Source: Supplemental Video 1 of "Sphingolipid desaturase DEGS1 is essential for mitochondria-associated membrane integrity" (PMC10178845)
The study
The authors use skin fibroblasts and tissue from controls and from patients with mutations in DEGS1, the enzyme that converts dihydroceramide into ceramide and whose loss causes a hypomyelinating leukodystrophy. They examine mitochondria, contacts between the endoplasmic reticulum and mitochondria, and lipid metabolism.

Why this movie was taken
It is one of two control movies (labelled CTLchild_1) to be set beside two movies of patient fibroblasts. Living, untreated control fibroblasts were stained with MitoTracker (50 nM), which marks mitochondria, and imaged in 3D by confocal microscopy (100x oil objective). The first frame shows the MitoTracker signal in red; the last shows an Imaris 3D reconstruction in which disconnected mitochondria each have a different colour, so colour marks separate objects, not another stain. Single panel. Stacks were taken every 16 min; the printed clock runs from 0:00:00 to 1:04:09, so many frames may be repeated, interpolated or display changes (not stated). Scale bar 10 µm.

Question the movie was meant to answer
What shape do mitochondria have in control fibroblasts, and does the number of separate mitochondria change over about an hour?

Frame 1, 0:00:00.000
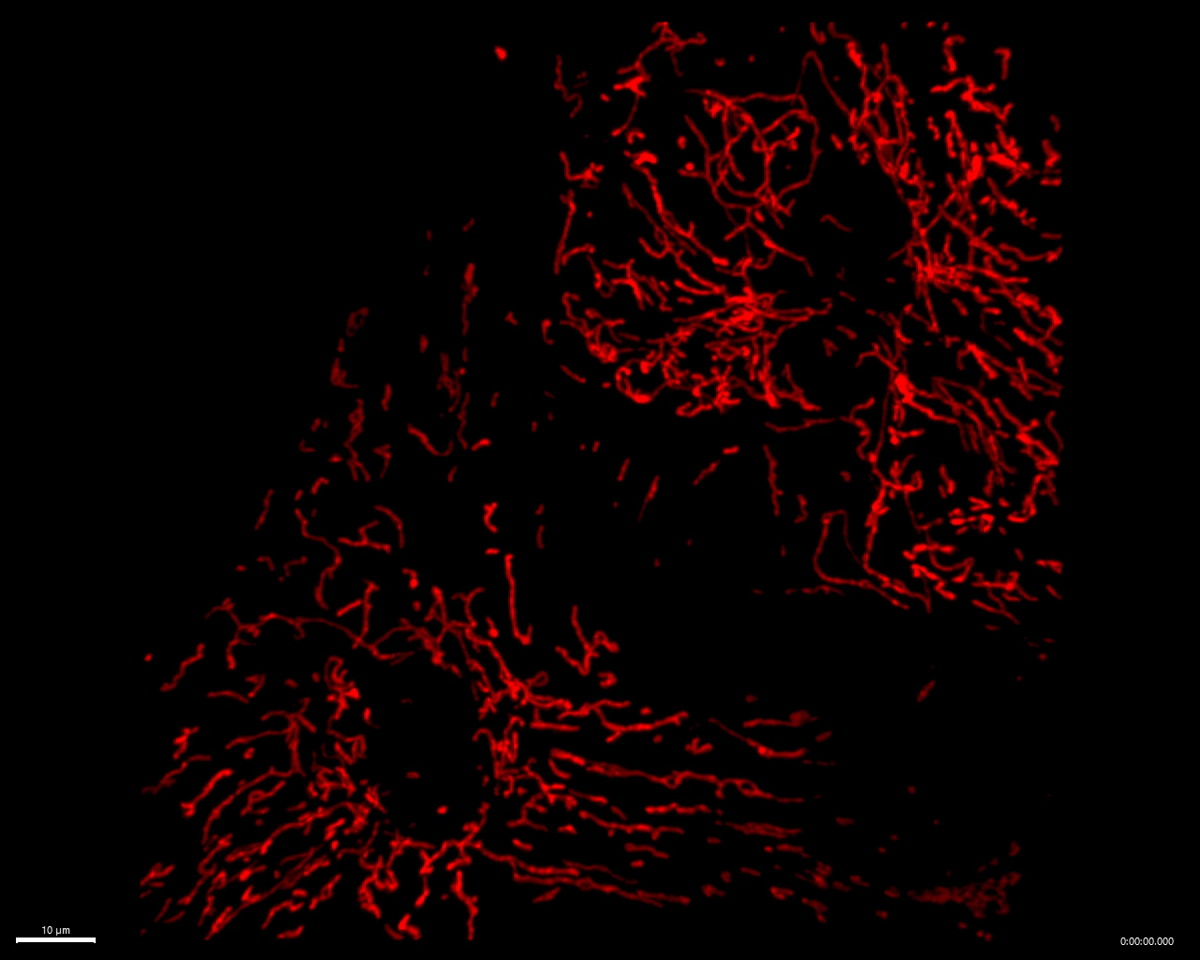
These control fibroblasts carry their mitochondria mostly as long, thin, sometimes branched tubules, mixed with short rods and a few dots. At least two cells are in view. Mitochondria crowd around oval unlabelled spaces, almost certainly nuclei, and in the lower cell they run outward in roughly parallel files, probably along microtubules, which are not labelled here. Toward the thin cell margins they become sparser and shorter. Near the upper nuclei, tubules overlap so densely that touching and truly fused organelles are hard to tell apart.

In other cells, this form reflects a balance: mitofusins and OPA1 fuse the outer and inner membranes, while DRP1 cuts tubules at sites where the endoplasmic reticulum wraps them. DEGS1 makes ceramide in that same reticulum, so its loss could plausibly disturb the contacts and shift the balance. These cells have working DEGS1 and set the baseline, with the coming hour testing whether the number of separate mitochondria holds steady.

MitoTracker uptake generally depends on membrane potential, so the widespread labelling suggests energised mitochondria, though the dye variant is not given. The predominance of tubules argues against wholesale fragmentation, but one time point cannot reveal fusion or fission rates.

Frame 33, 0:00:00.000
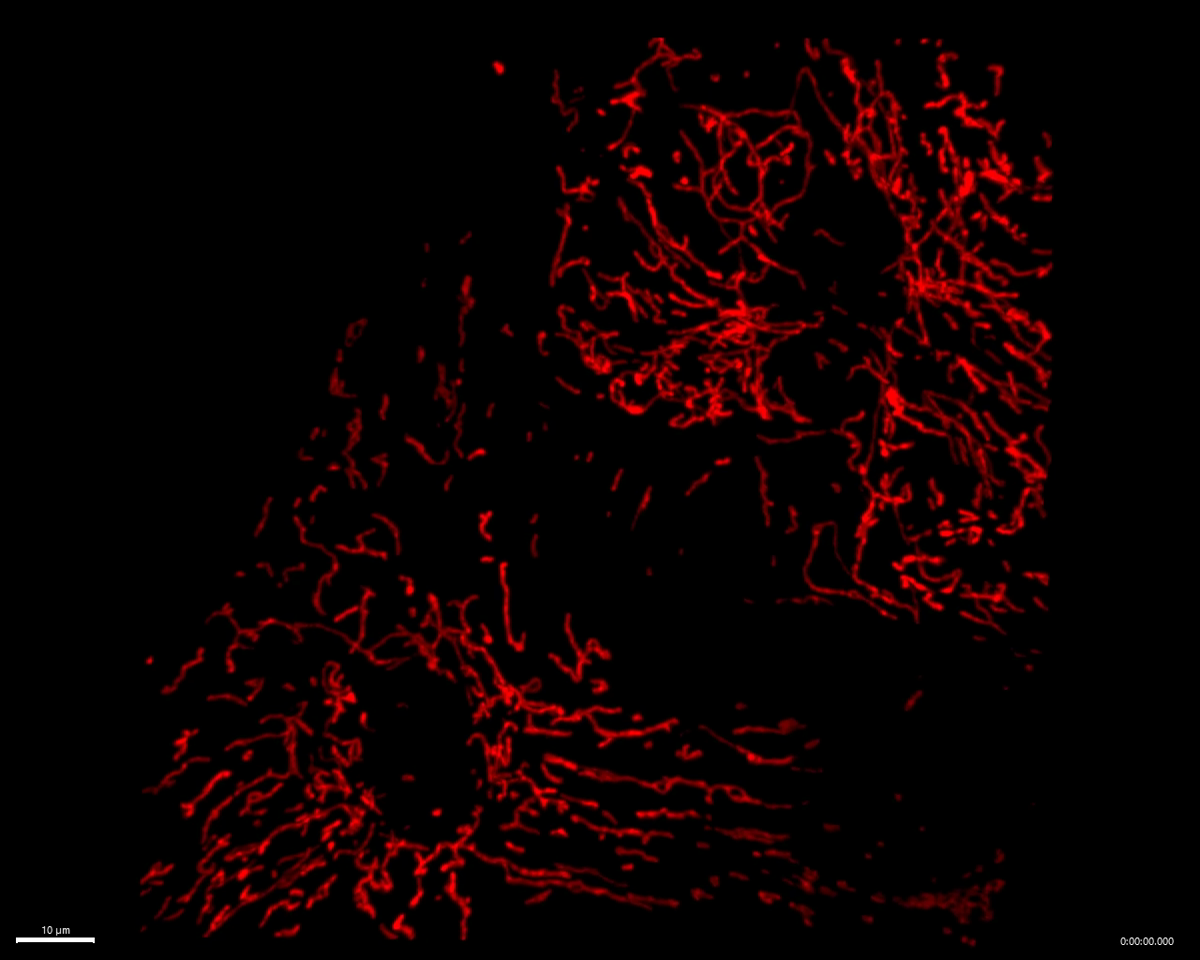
The mitochondria have not changed: the clock still reads zero, and the same tubules, loops and short rods keep their lengths, branches and neighbours. The small, smooth shift across both cells comes from tilting the 3D view, so it is neither cell migration nor transport along microtubules, and no fusion or division can be read from it.

The tilt does hint at how the network is arranged in depth. Neighbouring mitochondria keep nearly the same spacing as the view turns, including the short tubule within the upper dark oval, so most of them probably lie in a thin layer, as expected for fibroblasts spread flat on a substrate. In the dense knots beside the upper nuclei, tubules still overlap, so this small tilt does not show which are continuous and which merely cross. That distinction will affect any count of separate mitochondria, and the baseline remains a single time point.

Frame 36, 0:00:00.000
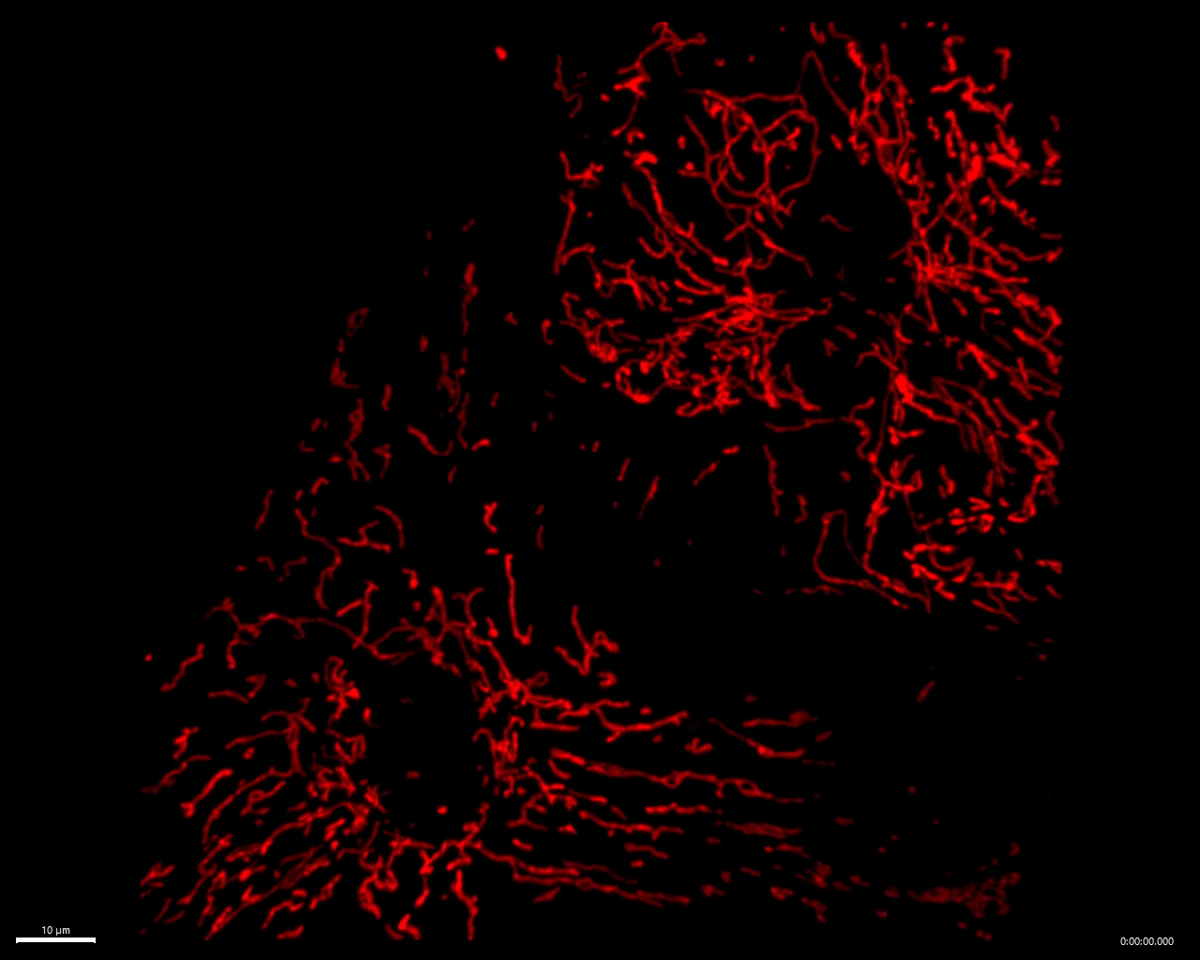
The mitochondria have not changed, because the clock still reads zero and this is the same stack seen from a slightly turned and enlarged view. The looped tubules beside the upper nuclear space, the long branched strand below it and the parallel files in the lower cell all keep their branches, gaps and free ends. No fusion, fission or transport can be inferred.

A few short tubules still appear within the upper dark ovals. If these ovals are nuclei, the tubules probably lie in the thin cytoplasm above or below them, since mitochondria do not normally enter the nucleus. My earlier suggestion of a thin mitochondrial layer stays tentative, as so small a turn barely tests depth. The upper cell region also ends abruptly at the imaged edge, so some mitochondria there are probably cut off, and a tubule leaving or entering the field could later alter the count without any fusion or division.

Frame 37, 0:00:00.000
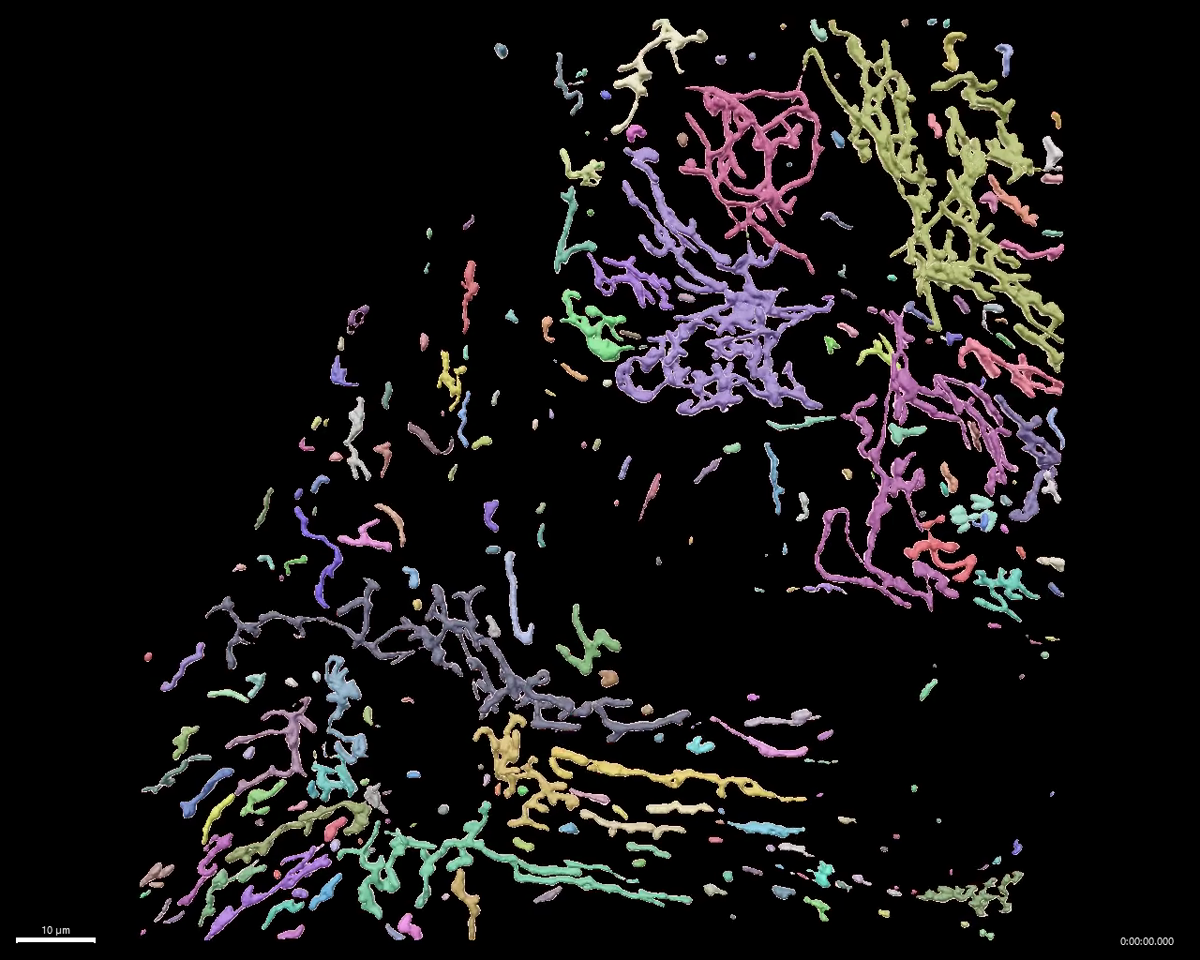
The mitochondria have not changed, since the clock still reads zero, but the same stack is now divided into separate objects, which shows how this control population is organised. Much of the mitochondrial mass near the upper nuclei belongs to a few large branched networks, including the looped tubules and the neighbouring hub, while many short rods and dots stand alone, especially toward the thin margins. In the lower cell, one long branched network arches over the nuclear space, and several of the parallel files are independent tubules. Such a gradient probably reflects crowding near the nucleus, where tubules meet and fuse more often.

Connectivity here is inferred from touching surfaces, not from shared membranes or matrix. The dense hub becomes a nearly solid mass where the MitoTracker signal showed crossing tubules, so some may be merged falsely. Conversely, a faint MitoTracker thread between the loops and the hub is broken in the reconstruction, so dim links can be lost. Changes in object number will therefore not automatically mean fusion or fission.

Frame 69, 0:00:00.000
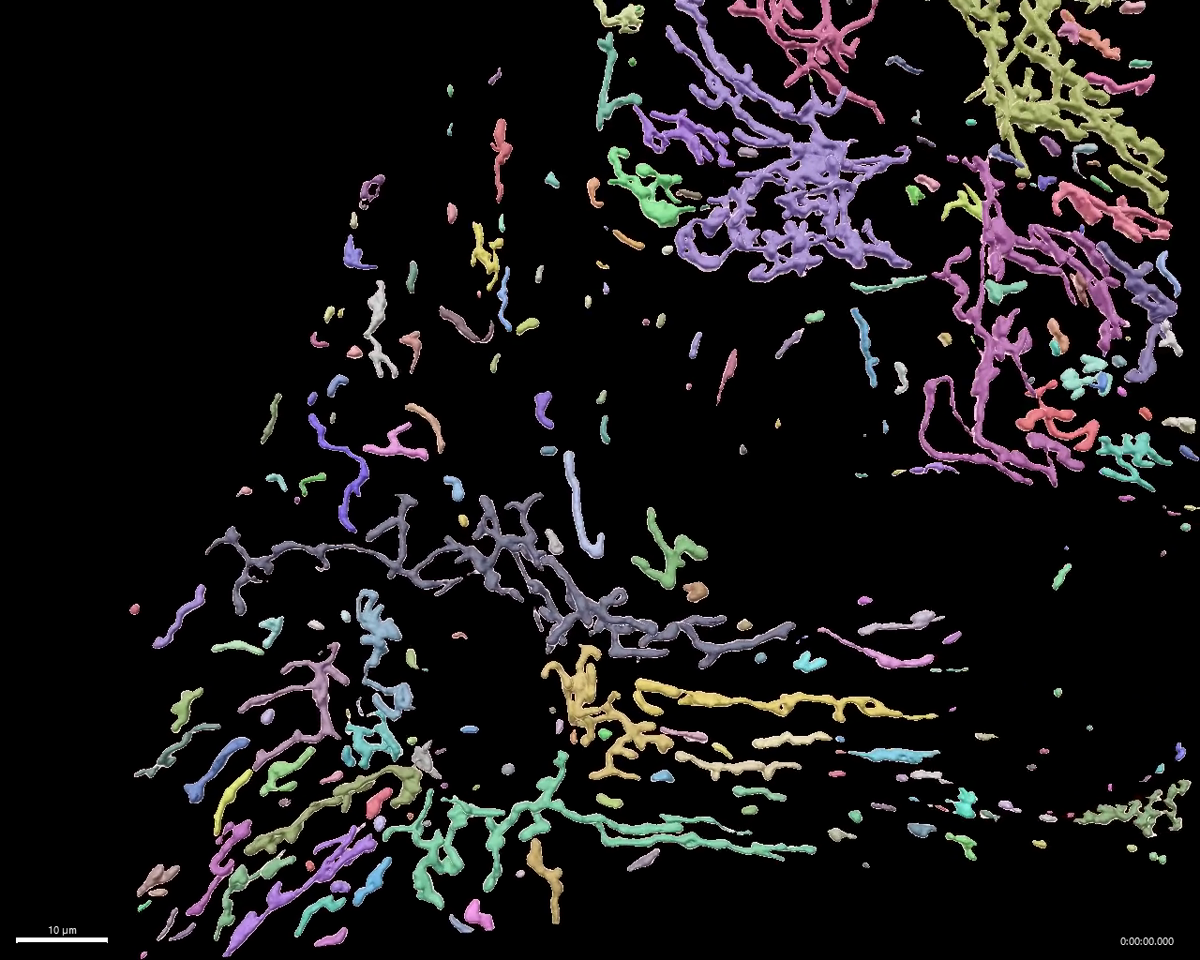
The mitochondria have not changed: the clock still reads zero, and every network keeps its branches and breaks while the view closes in on the lower cell. The upper networks are only being cropped by the view, so their disappearance is not loss of mitochondria.

The closer view shows the lower cell's polarity more clearly. Branched mitochondria surround the nuclear space, long tubules run from there along the cell's extension, at least two of them as arms of the lower perinuclear network, and farther out these give way to short rods and dots. Kinesin and dynein moving mitochondria along microtubules could produce such alignment, though no movement has been seen. A small branched cluster beyond the sparse stretch qualifies my earlier margin trend: it may be a distal pool in this cell's process or part of a neighbour, since the cell borders are unlabelled. Several long tubules also alternate between thick and thin segments. The narrow parts could be future fission sites, or simply places where weak dye signal thins the surface.

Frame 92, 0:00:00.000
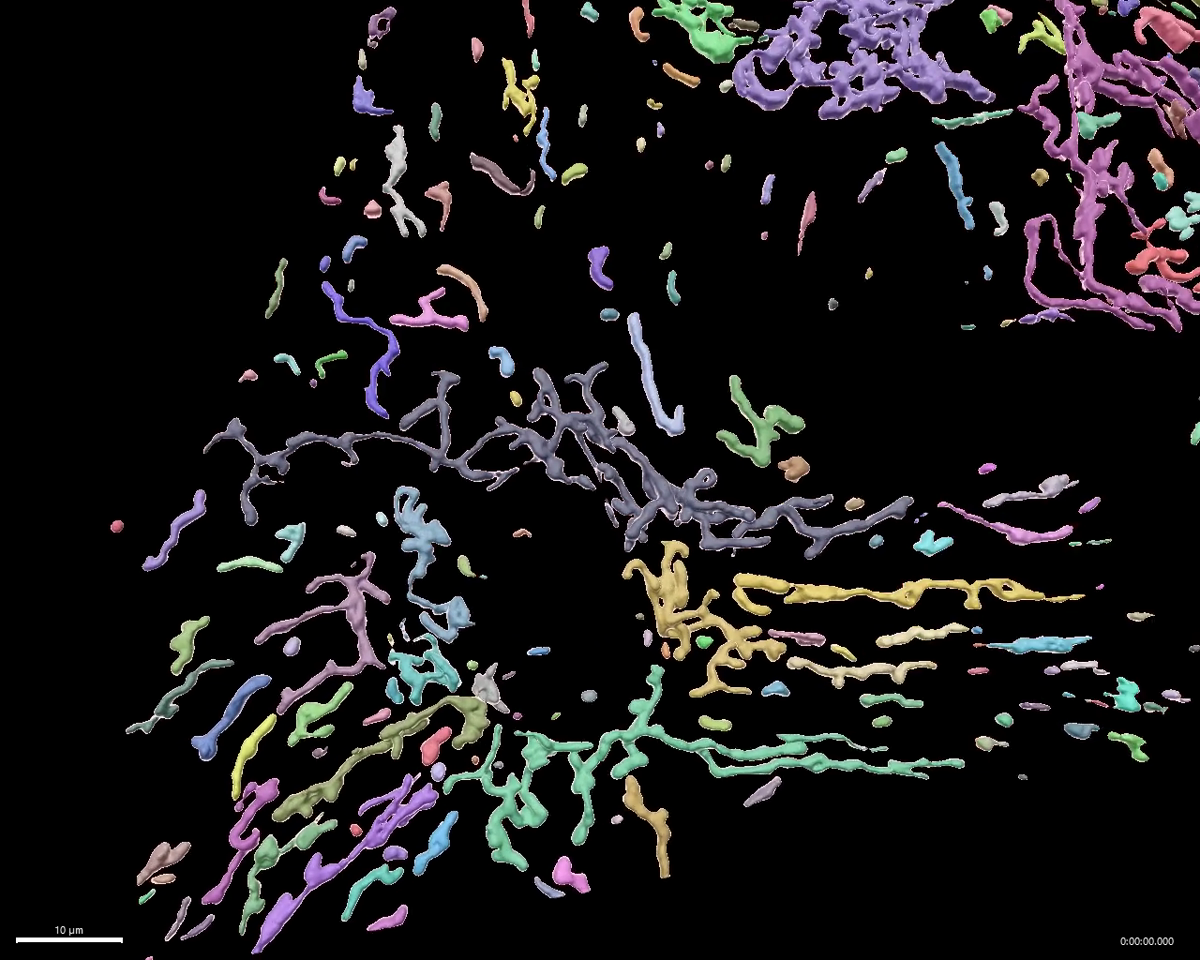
The mitochondria have not changed: the clock still reads zero, and each keeps its branches, gaps and neighbours as the view closes in further. The distal cluster and parts of the upper networks are lost only to cropping.

The closer view shows that the mitochondria ringing the lower nuclear space are not one continuous reticulum. Several separate branched networks sit side by side, with small dots and rods in the gaps. If those gaps are real, matrix proteins and mitochondrial DNA could not mix across them until fusion joined the neighbours. In the files along the cell's extension, some short tubules lie nearly end to end, which fits either past division or separate organelles sharing a microtubule track; a single time point cannot say which.

A few networks hold much of the mass while small pieces dominate the number, so a later count could change with little remodelling of the main networks.

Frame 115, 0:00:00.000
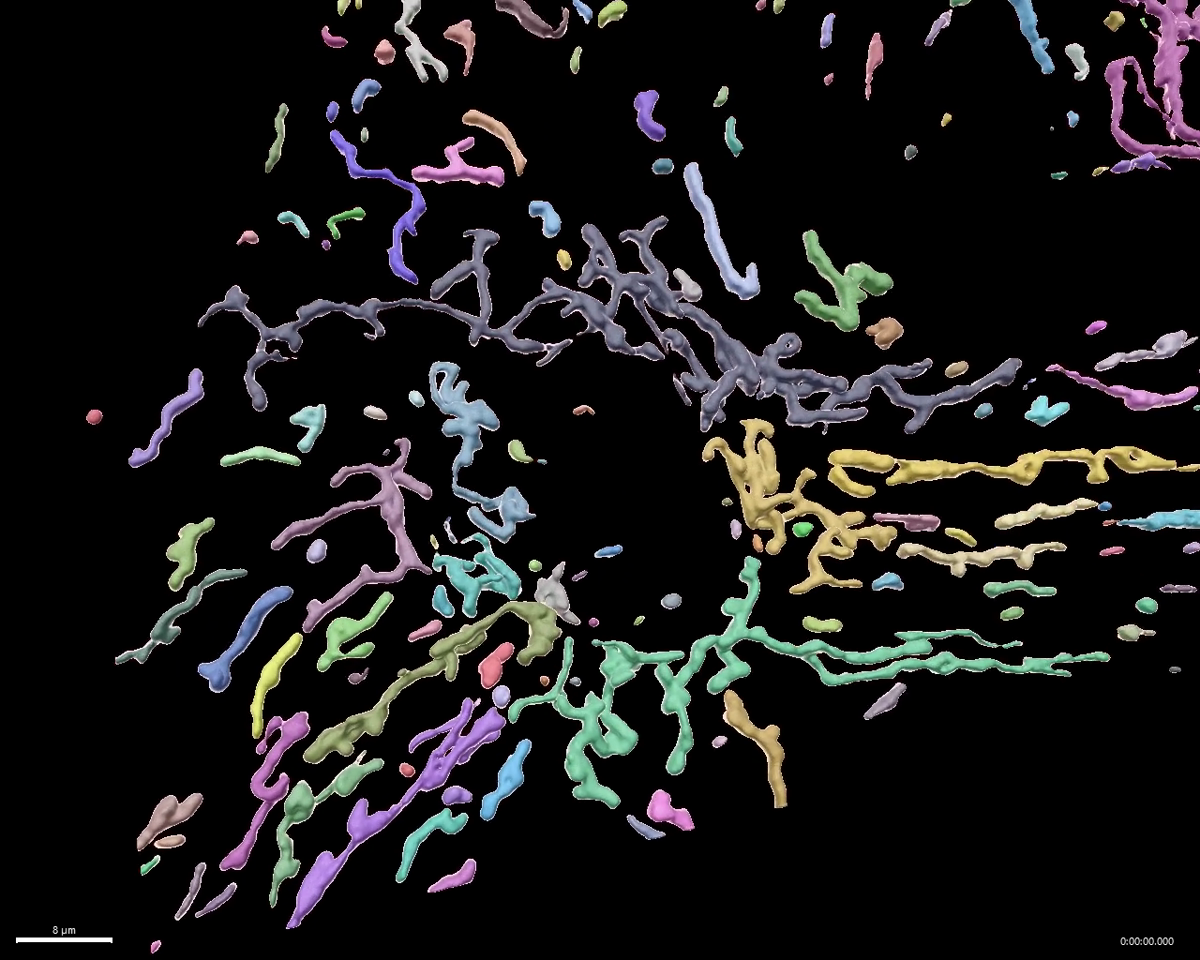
The mitochondria have not changed: the clock still reads zero, and the networks around the lower nuclear space keep their branches, gaps and small neighbours while the view closes in.

At this magnification the scale bar shows how far connected mitochondria reach in this control cell. The network arching over the nuclear space spans roughly 60–70 µm, several times the width of that space, and another below it extends about 45–50 µm, its two outward arms reaching into the cell's extension. If these surfaces reflect continuous membranes, membrane potential and matrix contents could be shared between the nuclear region and that extension.

Many rendered tubules are about 1 µm thick, wider than the few tenths of a micrometre typical of fibroblast mitochondria, so blur and surface fitting probably swell them and could bridge close neighbours. Fusion and fission remain untested.

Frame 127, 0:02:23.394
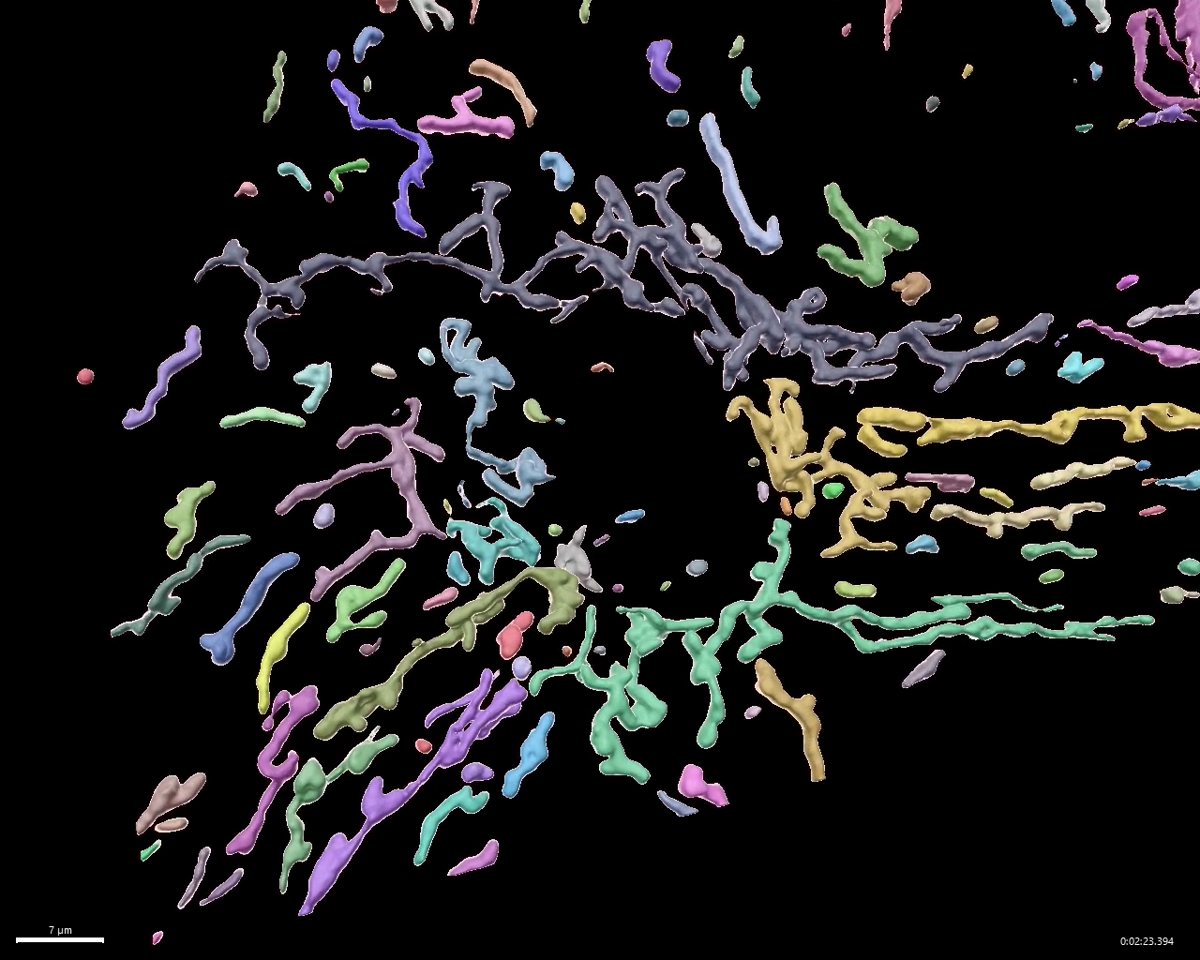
The mitochondria show no change, although the clock has now advanced by more than two minutes: the arching network, the arms of the lower perinuclear network, the neighbouring rods and even the smallest dots keep their shapes, breaks and relative positions. With stacks only every 16 min, this is almost certainly still the first one, so the stillness does not demonstrate a stable network.

The stillness itself supports that reading. In other living fibroblasts, mitochondria bend and jiggle within seconds and small ones can travel micrometres along microtubules in a minute or two, so such complete immobility would be unexpected here.

Fission and many fusion contacts also finish within seconds to minutes. A 16 min interval will therefore reveal only net remodelling: a tubule that divides and rejoins between stacks would look unchanged, and a steady count could hide balanced fusion and fission. The small gaps between the perinuclear networks and the outward files are useful places to check in the next stack.

